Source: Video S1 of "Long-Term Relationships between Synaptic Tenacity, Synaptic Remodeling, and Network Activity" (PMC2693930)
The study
The authors grow dissociated cortical neurons from newborn rats on thin-glass multielectrode dishes and follow individual postsynaptic sites by confocal microscopy for days while recording the network's electrical activity.

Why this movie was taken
Most experiments use older cultures (at least 17 days in vitro). This one follows a younger culture, mounted at about day 9-10 in vitro, as a check on the slow perfusion and repeated imaging. No drug is mentioned. A few neurons, and occasionally non-neuronal cells, express PSD-95:GFP (grey) from a lentivirus; bright puncta mark postsynaptic sites on dendritic spines and shafts. The caption says dendrites and axons are in view. Single panel, seven optical sections per time point, probably shown as a maximum projection. Images were taken every 10 min for about a week (probably the day 10 to 17 recording of Figure S4). Many movie frames are repeats, so the real time per distinct frame is unsure. No clock or scale bar is visible in the first and last frames.

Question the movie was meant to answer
What happens to the dendrites, other processes and PSD-95:GFP puncta of a young neuron during a week of continuous imaging, and does their condition change?

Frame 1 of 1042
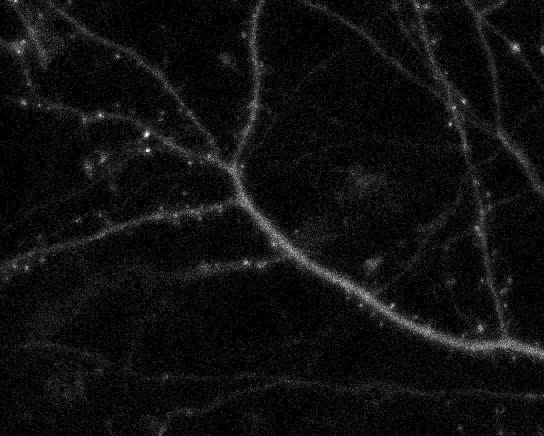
This young cortical neuron is still wiring itself into a network, and PSD-95:GFP shows both its dendrites and its forming excitatory synapses. PSD-95 is a scaffold under the postsynaptic membrane that holds NMDA receptors and, through TARP proteins, AMPA receptors opposite glutamate-releasing boutons. Other work shows that its molecules exchange between synapses and a shared dendritic pool, so a punctum can outlast its individual molecules. The presynaptic axons are mostly unlabelled, so puncta are likely synapses rather than proven ones.

One thick dendrite tapers and divides into several thinner daughters at a branch region, and further branches leave along its length. The scaffold is spread through the shafts, strongest in the thick trunk, where more cytoplasm probably holds more unclustered protein. Puncta are small, uneven and fairly sparse: some sit on the shaft, others just beside it on short protrusions, probably filopodia or early spines, and a few are much brighter. This fits an arbor early in synapse formation. Faint, thin processes crossing the field may be axons or other cells' dendrites.

The dendrites look continuous and unbeaded, so the neuron appears healthy at the start. The week ahead tests whether branches persist, and whether puncta are gained, lost or enlarged, under perfusion and repeated laser exposure.

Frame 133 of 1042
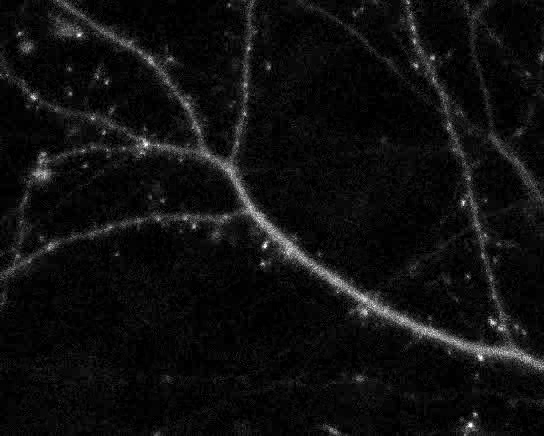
The neuron is still remodelling its arbor, adding some dendrite while withdrawing other dendrite. The left daughter builds a side branch: a faint process near its brightest punctum becomes an arching dendrite that bends toward the lower-left dendrite. Microtubules and membrane probably fill and stabilise it.

The upper-left daughter thickens, and its fork shifts outward, leaving a longer shared stem. Tension or joining of neighbouring shafts could do this. The short branch below the main fork shrinks stepwise until only puncta remain beside the trunk, suggesting retraction, perhaps because its synapses failed to stabilise it.

Puncta differ in persistence. A bright one on the left daughter apparently survives at the new fork, in line with synapses anchoring branches, though one case cannot prove it. Many smaller puncta appear, vanish or move, while brighter ones gather near the thin dendrite's junction with the trunk.

Surviving shafts remain unbeaded; gaps in them partway through closed again, so they were probably focus loss, not breakage.

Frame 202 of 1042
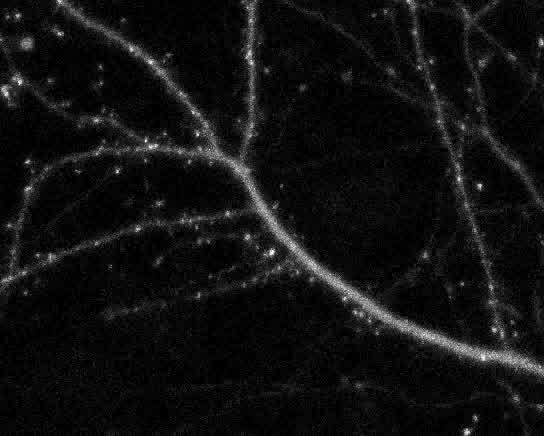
The neuron has begun rebuilding dendrite where it recently lost a branch. Beside the surviving puncta below the main fork, a faint process appears, lengthens toward the lower left, briefly becomes thick and bright-tipped, then thins into a longer shaft with small puncta. A second fine process follows just above it. Actin-driven extension followed by microtubule entry is the probable mechanism, and the broad tip may be a growth cone; a detached patch beyond it comes and goes and could belong to another cell.

This tempers my earlier suggestion of synapse failure: the site was not abandoned, and its bright punctum persists throughout. It may mark a contact that favours regrowth, though nearness is not proof.

The arching side branch loses the swelling at its bend and becomes a smooth, continuous shaft, consistent with consolidation. Its thin upper neighbour instead fades and kinks, perhaps losing tension or beginning to withdraw. Puncta become more distinct along the lower-left dendrite, suggesting more scaffold is clustering at synapses.

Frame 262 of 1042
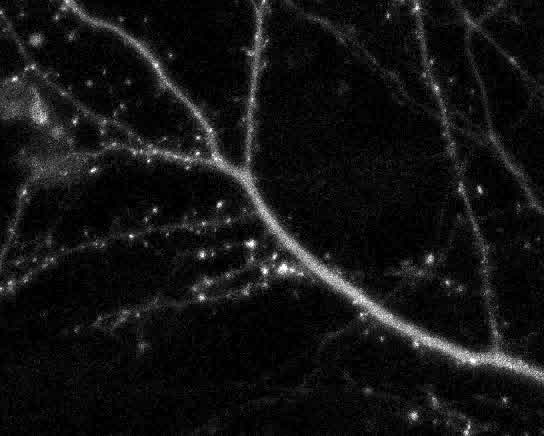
The young arbor keeps gathering scaffold into synapses while one or more motile cells appear to move among its dendrites. Diffuse, lumpy bodies show up beside the arching branch, then near the regrowing one, then elsewhere, and a large one now covers the arch's bend. Such rapid relocation suggests a migrating non-neuronal cell, perhaps microglia, carrying PSD-95:GFP or autofluorescent material. This favours another cell as the source of the detached patch noted earlier. The arch continues beyond the cell, but whether the covered stretch is intact cannot be judged.

Puncta at the base of the regrowing dendrite become brighter and more numerous, and that shaft persists, fitting synapse assembly alongside consolidation. The lower-left dendrite instead dims while its puncta remain, from scaffold redistribution, thinning or slight defocus.

The thin upper neighbour is not withdrawing, as I suggested: it straightens, and its meeting point with the left daughter shifts outward, probably through tension and adhesion drawing the two shafts together. The upper-left daughter becomes wavier, so surviving dendrites are still mechanically pliable.

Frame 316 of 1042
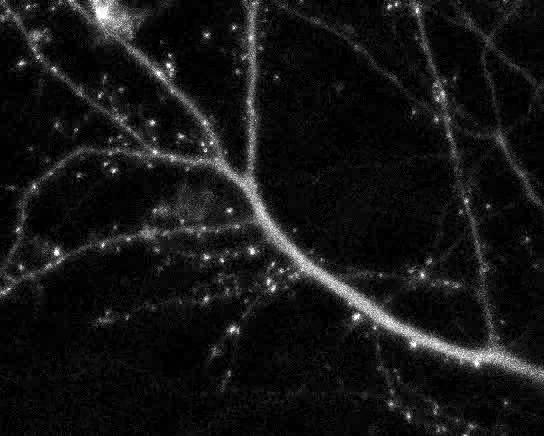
The neuron is consolidating its upper branches while redistributing growth below the trunk. The motile cell leaves the arch, and the dendrite beneath is continuous, so the contact did no lasting visible damage. Diffuse bodies now lie both on the upper-left daughter and beside the trunk, which suggests at least two such cells. The thin upper neighbour becomes straighter and sharper where it meets the left daughter, fitting tension along a stabilising shaft.

Below the fork, a faint process lengthens downward, then gains bright puncta, as scaffold probably enters and clusters there. The older regrowing shafts dim and look patchier, and the brightest cluster at their base gives way to smaller puncta, so its scaffold has dispersed or its synapses have rearranged; the punctum just above it persists. This weakens my reading that the regrowth was consolidating.

Farther along the trunk, puncta line a rightward process and a descending one, both now clearer. The lower-left dendrite brightens again, arguing against lasting thinning.

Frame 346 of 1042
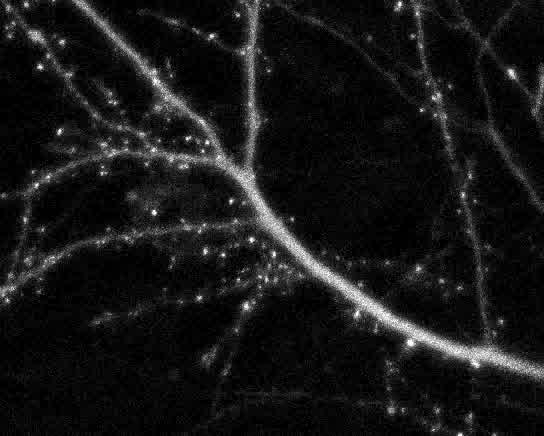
The neuron is sprouting again from its upper dendrites while its thinner shafts keep shifting. On the upward daughter, puncta beside the shaft become linked by a fine process that now joins it as a side branch with puncta along it. Because the puncta show first, scaffold may have been clustering in a protrusion too thin to see, or they belonged to another process.

A fine bridge briefly spans from a bright spot on the upper-left daughter to the left daughter, then collapses to a tuft, so not every sprout is stabilised. The thin upper neighbour loses its straightness and kinks, weakening my claim that it was stabilising under tension. The arch rounds and brightens.

Below the fork, the downward branch becomes a more continuous shaft, and small puncta multiply at its base. A bright punctum on the lower-left dendrite disappears, showing that brightness does not guarantee persistence. The upper-left motile cell leaves an intact shaft, while the diffuse body beside the trunk lingers.

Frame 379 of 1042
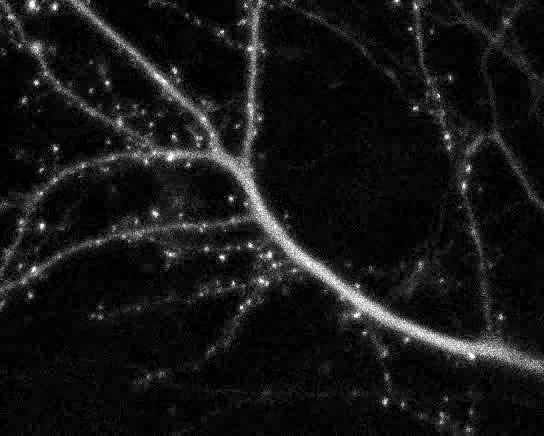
The neuron is trading one fine branch for another below the fork while its larger dendrites tighten their course. The downward branch had two limbs: the swollen-tipped one quickly lengthens toward the lower left, then stalls, while its sister fades out, as if resources favoured one limb, though coincidence or defocus is possible.

The thin upper neighbour loses its kinks and again runs straight into the left daughter, so its shape reflects fluctuating tension rather than steady stabilisation or withdrawal. The arch also loses its angular bend. The side branch on the upward daughter fades back to a row of puncta, and a sprout from the upper-left daughter rises and vanishes: most new protrusions are still provisional.

Near the fork, a cluster of puncta on the left daughter gives way to one bright, persistent punctum, probably scaffold accumulating at one synapse, while a bright punctum on the trunk dims. At the far right, two thin dendrites become linked by a short bridge where one kinks, suggesting adhesion and pulling. Major shafts stay unbeaded.

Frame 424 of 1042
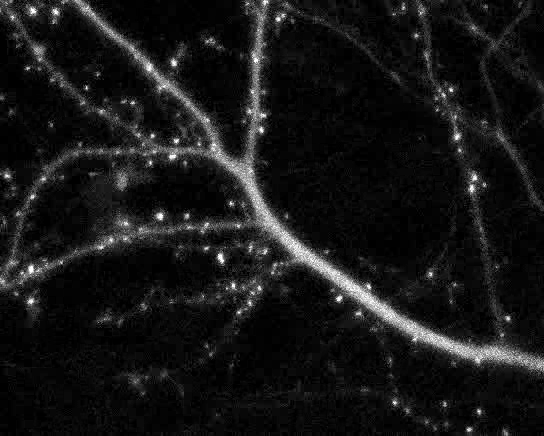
The neuron keeps its main dendrites while its finest branches and adhesions remain changeable. Below the fork, the faded sister limb reappears beside the lower-left limb and both coexist for a time, so my idea that one limb had replaced the other was wrong. Both then dim and look patchy, leaving puncta near the base and a separated tuft; partial withdrawal, scaffold redistribution or focus loss could explain this.

At the far right, the bridge disappears early and the kinked dendrite straightens, as if a temporary adhesion had released its pull. Puncta along its neighbour become brighter, consistent with scaffold clustering. The arch regains a sharper bend as its upper stretch straightens, fitting renewed tension.

Diffuse bodies shift between the arch and lower-left dendrite, probably motile cells. That dendrite briefly looks interrupted beneath one, then is continuous again, arguing against breakage. The bright punctum on the left daughter survives but dims after peaking, while one below the lower-left dendrite brightens: individual synapses probably gain and lose scaffold without disappearing.

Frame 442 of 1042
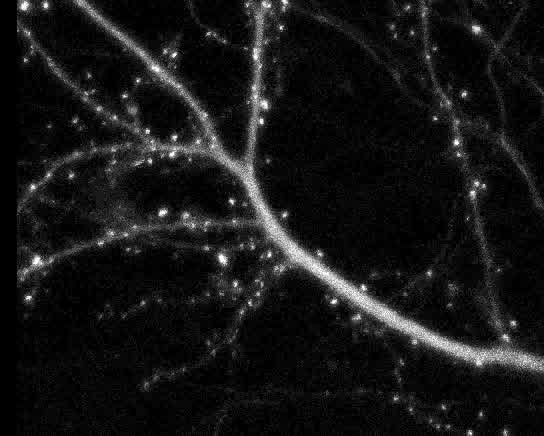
The neuron is rebuilding continuity in its lower branch while leaving its main arbor in place. Below the fork, the puncta of the lower-left limb become joined by a thin shaft that ends in a brighter tip close to where the separated tuft lay. That tuft was therefore probably this limb's own tip, its connecting shaft too dim to see, and my suggestion of partial withdrawal looks wrong. Scaffold probably refilled or clustered along the shaft, though better focus could contribute. The sister limb stays faint and patchy.

The arch again trades its sharp bend for a rounded curve, as if its tension had eased; its outer limb now reaches the cropped edge, so its far contact cannot be judged. Beneath it, the diffuse body keeps changing shape and briefly forms a narrow bright streak, fitting a motile cell extending processes.

A punctum on the upward daughter brightens, as does one on a far-right dendrite, probably by gaining scaffold, while the brightest puncta beside the lower-left dendrite persist.

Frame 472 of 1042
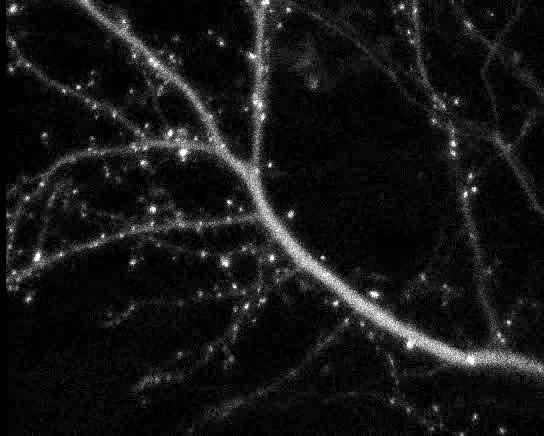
The neuron is growing a new branch from the underside of the trunk, beyond the older regrowing limbs. A broad, diffuse swelling first appears against the trunk and moves outward. A thin process then joins that site to the trunk and lengthens steadily, showing a broad, bright tip before reaching the lower edge of the field. A growth cone advancing on actin, with microtubules extending the shaft behind it, is the likely mechanism, though a motile cell could have caused the early swelling. The branch carries few distinct puncta, so its outgrowth seems to precede obvious scaffold clustering.

The older lower-left limb dims, then refills and gains a thick tip, and its sister becomes more continuous, so neither has been eliminated. Fine beaded links between the left daughter and lower-left dendrite appear briefly and dissolve.

Puncta on the left daughter and along the trunk brighten, probably gaining scaffold, while the bright one beside the upward daughter soon fades. The diffuse body leaves the arch, and the exposed dendrites remain intact.

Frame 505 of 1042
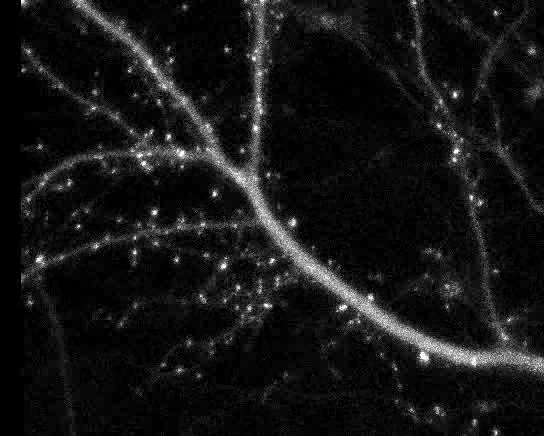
The neuron fails to keep its newest branch while another process advances nearby. The branch beneath the trunk shortens, dims and breaks into patches until only a small tuft and isolated puncta mark its course. Withdrawal is likely, with defocus possible; having few scaffold clusters may have left it poorly anchored.

Late in the interval, a faint process with a bulbous tip appears below the outer lower-left dendrite, then quickly extends as a thin shaft to the field edge. The tip suggests a growth cone, but the shaft has few puncta and could be an axon or another cell's process that merely meets this dendrite.

The older lower-left limb loses its thick tip and becomes more beaded, though many puncta remain. Beneath the arch, the inner link to the lower-left dendrite fades. Puncta gather where the thin upper neighbour meets the left daughter, whose brightest punctum persists but dims. A trunk punctum shifts along the shaft while staying bright, so persistent synapses can also move. Major dendrites remain continuous.

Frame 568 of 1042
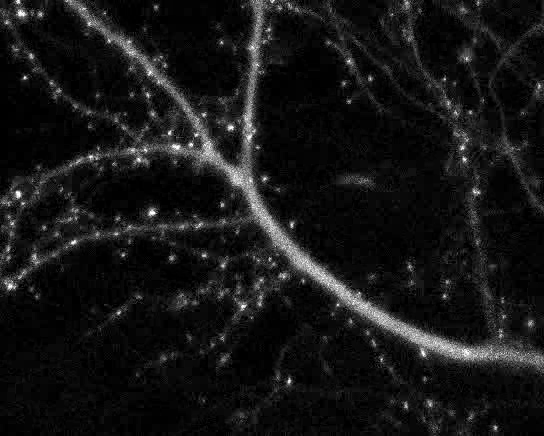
The neuron keeps its trunk and main dendrites while fine branches sprout in two regions. Beneath the trunk, around the tuft left by the withdrawn branch, a thin process reappears as faint threads, then becomes a bent shaft with a bright punctum. The failure I described was therefore not final: the neuron probably regrew there, or refilled a remnant too dim to see. Between the upward daughter and the far-right dendrites, several fine processes already lined with puncta become clear from about frame 545 and stay, so extension and scaffold clustering may overlap; the dendrite they come from lies outside the field.

In the angle between the upper-left and upward daughters, a punctum brightens first and holds. A broad, smooth streak then slides down beside the upward daughter to the same place and spreads out, more like a motile cell's process than a new branch carrying that synapse.

A lobed body abruptly covers the end of the lower-left limb and soon leaves, with the limb still present; other bodies come and go. The process that had reached the field edge shortens toward the lower-left dendrite and vanishes quickly, so it was transient. The thin upper neighbour slackens again. The newly exposed arch descends, with puncta, close to the lower-left dendrite; contact is unproven. A trunk punctum flickers and dims, while those on the left daughter and beside the lower-left dendrite persist.

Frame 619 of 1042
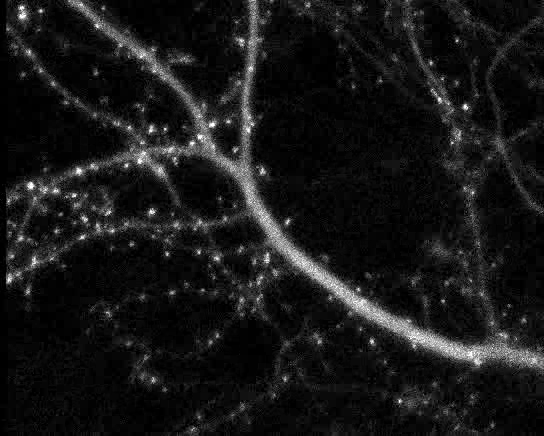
A motile cell starts to cross the dendrites while the neuron extends its branch beneath the trunk. Late in the interval a diffuse body appears by the lower-left dendrite, lies along it, then moves in a nearly straight line through the gap to the left daughter within about six frames. By the end it forms a thick, smooth shape at the left daughter, tapering back toward the lower-left dendrite. Steady travel across two dendrites fits a migrating non-neuronal cell with a trailing process better than a new dendritic branch, though a side branch cannot be fully excluded. The thin upper neighbour becomes straighter and more continuous, still meeting the left daughter.

Below the trunk, the bent branch becomes a longer beaded shaft reaching the field edge, so its regrowth has persisted. A bright wedge with fine extensions briefly appears between it and the older lower limbs, and a large diffuse body passes near the base of the far-right dendrite; both suggest other motile cells, although the wedge could be a growth cone. The puncta-lined processes near the far-right dendrites persist, whereas the smooth streak beside the upward daughter comes and goes. The bright punctum above the lower-left dendrite survives with fluctuating brightness, so its scaffold content probably varies without synapse loss.

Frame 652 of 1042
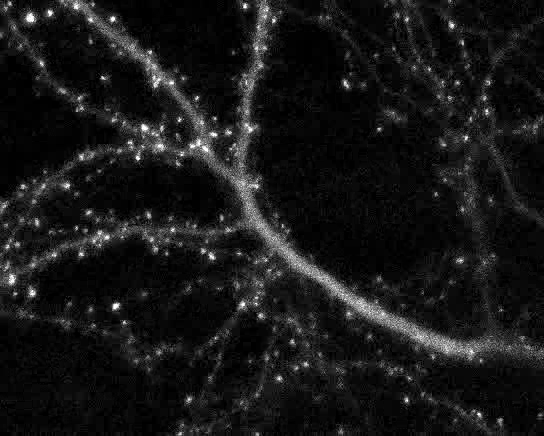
The motile cell finishes its crossing and leaves the dendrites intact. Its bright body moves from the left daughter onto the thin upper neighbour and away along it within about six frames, while the shaft left in the gap thins to a thread that still reaches the lower-left dendrite, then fades. This order makes the shaft a trailing process of the cell, not a branch, and the neighbour still ends visually at the left daughter.

At the tips of the older lower limbs, a lumpy body gives way to a smooth process that reaches the outer edge of the field, briefly with a bright leading end; it may be a cell's process or a growing neurite. Below the fork, a fine limb extends downward over several frames and gains puncta, continuing the local regrowth.

At the very end, the arbor changes abruptly. Puncta stand out more densely along the left and lower-left dendrites, shafts dim, the left daughter bows, and beaded branches appear beneath the trunk. Scaffold moving from shafts into synapses would fit maturation, but this single step alters the fine pattern more than about 100 frames of ordinary remodelling do. A recording gap, changed focal planes, or both are likely, so its speed cannot be judged and individual puncta cannot be matched confidently. The main dendrites remain continuous.

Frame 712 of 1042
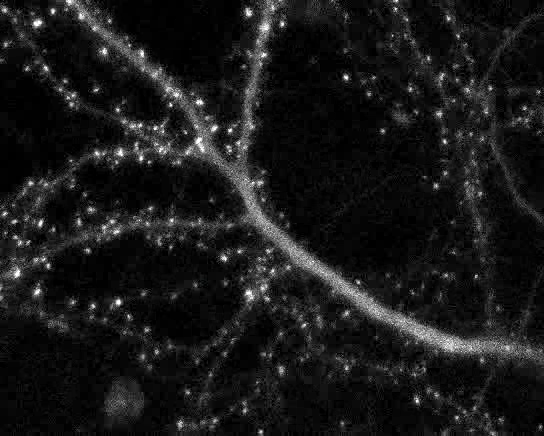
The neuron is now holding a denser set of excitatory synapses on a stable arbor. The denser, brighter puncta that appeared so abruptly last time persist throughout, so that step was not a momentary focus error, though a recording gap still hides its true speed. Along the left, lower-left and upper-left daughters, many puncta sit beside the shafts rather than on them, consistent with scaffold in spine heads, although some may belong to overlapping processes. The bright cluster where the left daughter meets the upper-left daughter also endures.

Below the fork, puncta at the base of the regrown limbs brighten while the limbs stay faint and beaded, probably because scaffold is accumulating there.

Fast movement continues around this framework. A smooth process lacking obvious puncta briefly spans the upper-left and upward daughters, shrinks to a diffuse tuft and disappears. It may be a motile cell's process rather than a neuronal sprout. A lobed body passes through the lower branches, and a rounded one later appears nearby, fitting roaming cells; the neighbouring dendrites remain continuous.

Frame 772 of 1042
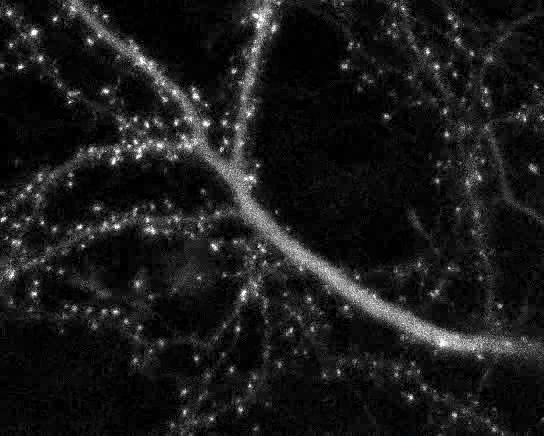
The neuron is holding its synapse-rich arbor while scaffold is shared out differently among neighbouring sites. The bright cluster where the left and upper-left daughters meet loses its prominence, and puncta just along the left daughter form a dense, more even band. Scaffold exchange between synapses, or small movements of spines, could explain this. On the trunk beside the fork, a small group brightens midway and stays bright, fitting local accumulation. The bright puncta at the base of the lower limbs and just above it persist, while a descending limb there becomes easier to follow.

Motile cells keep probing around this framework. Early on, beside a small diffuse body at the far-right dendrites, a smooth process with a swollen tip advances across the gap toward the main fork, then vanishes. A compact bright spot next appears where the body lay and crosses the far-right dendrites step by step, farther than an anchored synapse would move; it may be the rounded body or cargo of the same cell. Beneath the lower-left dendrite, another diffuse body changes repeatedly from elongated to arched to narrow, then spreads. Beyond the far-right dendrites, a smooth process without obvious puncta, possibly an axon, develops a sharper kink, suggesting local pulling. Major dendrites remain continuous and unbeaded.

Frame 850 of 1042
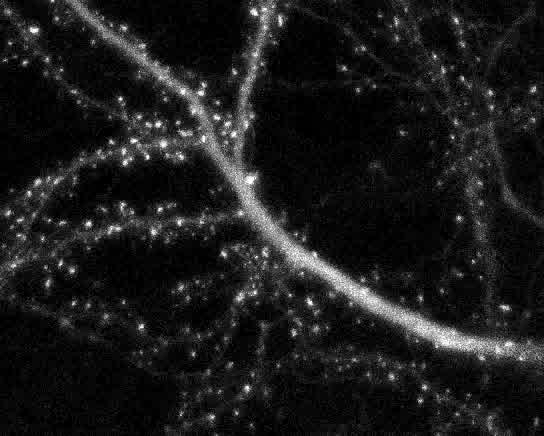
The neuron is keeping its synapse-bearing arbor while concentrating scaffold at selected sites. Beside the main fork, the small group of trunk puncta resolves stepwise into one large, bright punctum that then persists. A single synapse may be enlarging, or neighbouring puncta may have merged or moved too close to resolve. The brightest punctum at the base of the lower limbs also persists, whereas a smaller one close beside it dims and drops out; the limbs themselves remain. Synapses a short distance apart can therefore follow different courses. Along the left and lower-left daughters, puncta stay numerous and distinct beside the shafts, fitting scaffold held in spines.

The diffuse body beneath the lower-left dendrite narrows and leaves, as a motile cell would, and a thin row of puncta is then visible there, possibly a process it had obscured. From midway, a very fine thread without obvious puncta runs from near the upward daughter toward the far-right dendrites, probably an axon crossing the gap. The trunk brightens late, perhaps from more unclustered scaffold or a focus change, and remains smooth and unbeaded.

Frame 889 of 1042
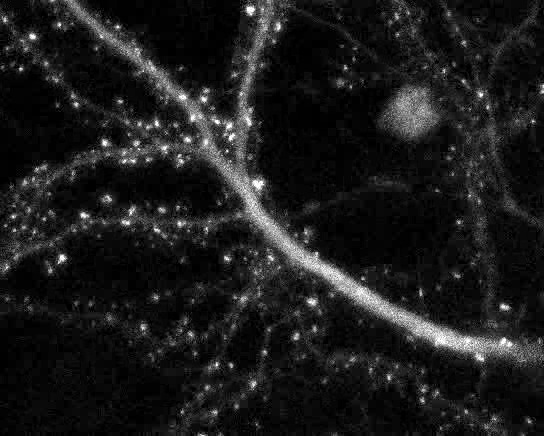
The neuron keeps its arbor intact while a large cell crosses the far-right dendrites and slows in the gap beside them. It appears beyond those dendrites and is across them about two frames later, with a short tail on its trailing side and a point on its leading side; it then rounds up and only creeps toward the upward daughter. Fast travel followed by slowing suggests active migration, perhaps by microglia. Its diffuse, unclustered signal could be PSD-95:GFP without synapses to anchor it, or autofluorescence. That signal falls by about a quarter after entry while the trunk does not dim, so the cell may be moving out of the focal planes or losing fluorescence; a loosely attached, rounded or dying cell is also possible. The dendrites it passed, and their puncta, remain, so the crossing caused no visible breakage.

Later, a faint, smooth process without obvious puncta appears in the gap, reaching from near the trunk toward the area below this cell. It may be a cell protrusion or a passing axon.

The large punctum beside the fork persists, now standing slightly off the trunk, as a spine synapse might. A small group beneath the lower-left dendrite brightens, probably gaining scaffold.

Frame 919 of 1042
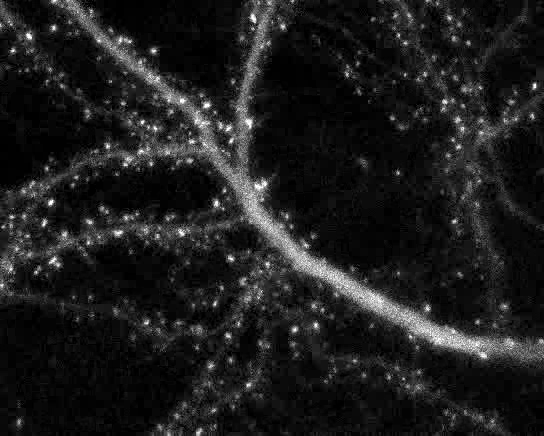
The large cell keeps probing the gap and dimming for most of the interval, then is gone from the field. While it creeps toward the upward daughter, faint, smooth extensions come and go on its leading side, with a separate patch still there just before the end, and it loses its rounded outline for a time. This fits a motile cell, probably non-neuronal and perhaps microglial. Its signal drops by another third while the trunk stays bright, so it may be leaving the focal planes, or losing its fluorescent protein as a failing cell would. The faint process below it fades early, so it was more likely a cell protrusion than a stable axon.

The cell's disappearance coincides with another abrupt, field-wide step. The left and lower-left dendrites change course, the cluster between the upper-left and upward daughters becomes less prominent, and puncta stand out more densely on the far-right dendrites. Scaffold may have been redistributed, but the pattern changes in one step by as much as ordinary remodelling changes it over roughly 30 to 60 frames. A recording gap or new focal planes are likely, so rates cannot be judged.

The large punctum beside the fork survives but repeatedly resolves into two lobes, so it may be two adjacent synapses rather than the single enlarged one I favoured. The main dendrites remain continuous and unbeaded.

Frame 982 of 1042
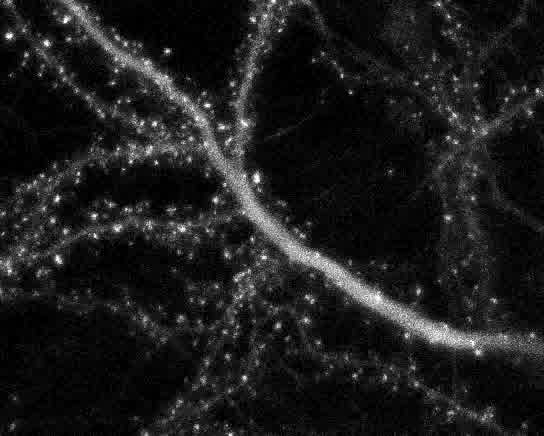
The neuron is holding its main arbor and its dense synapses, while fine processes and roaming cells keep changing around them. The thin upper neighbour, faint and broken at first, regains a distinct shaft lined with puncta that runs down to the left daughter, where puncta become crowded. Scaffold refilling or renewed tension could do this, though a focus change could contribute.

A punctum on the underside of the trunk, along its thicker and so probably soma-ward stretch, stands out from the start and stays, consistent with scaffold held at one synapse. The large punctum beside the fork persists, changing from a sideways spread to a more compact, upright shape, as a spine pair or a mobile spine head might.

A diffuse body appears beside the upper-left daughter, then in the gap, then near the far-right dendrites; if it is one cell, it crosses quickly and breaks no dendrite visibly. Late on, a smooth, arching process without obvious puncta reaches from the fork into the gap, then shrinks to a faint thread, more like a motile cell's process or an axon than a new dendrite.

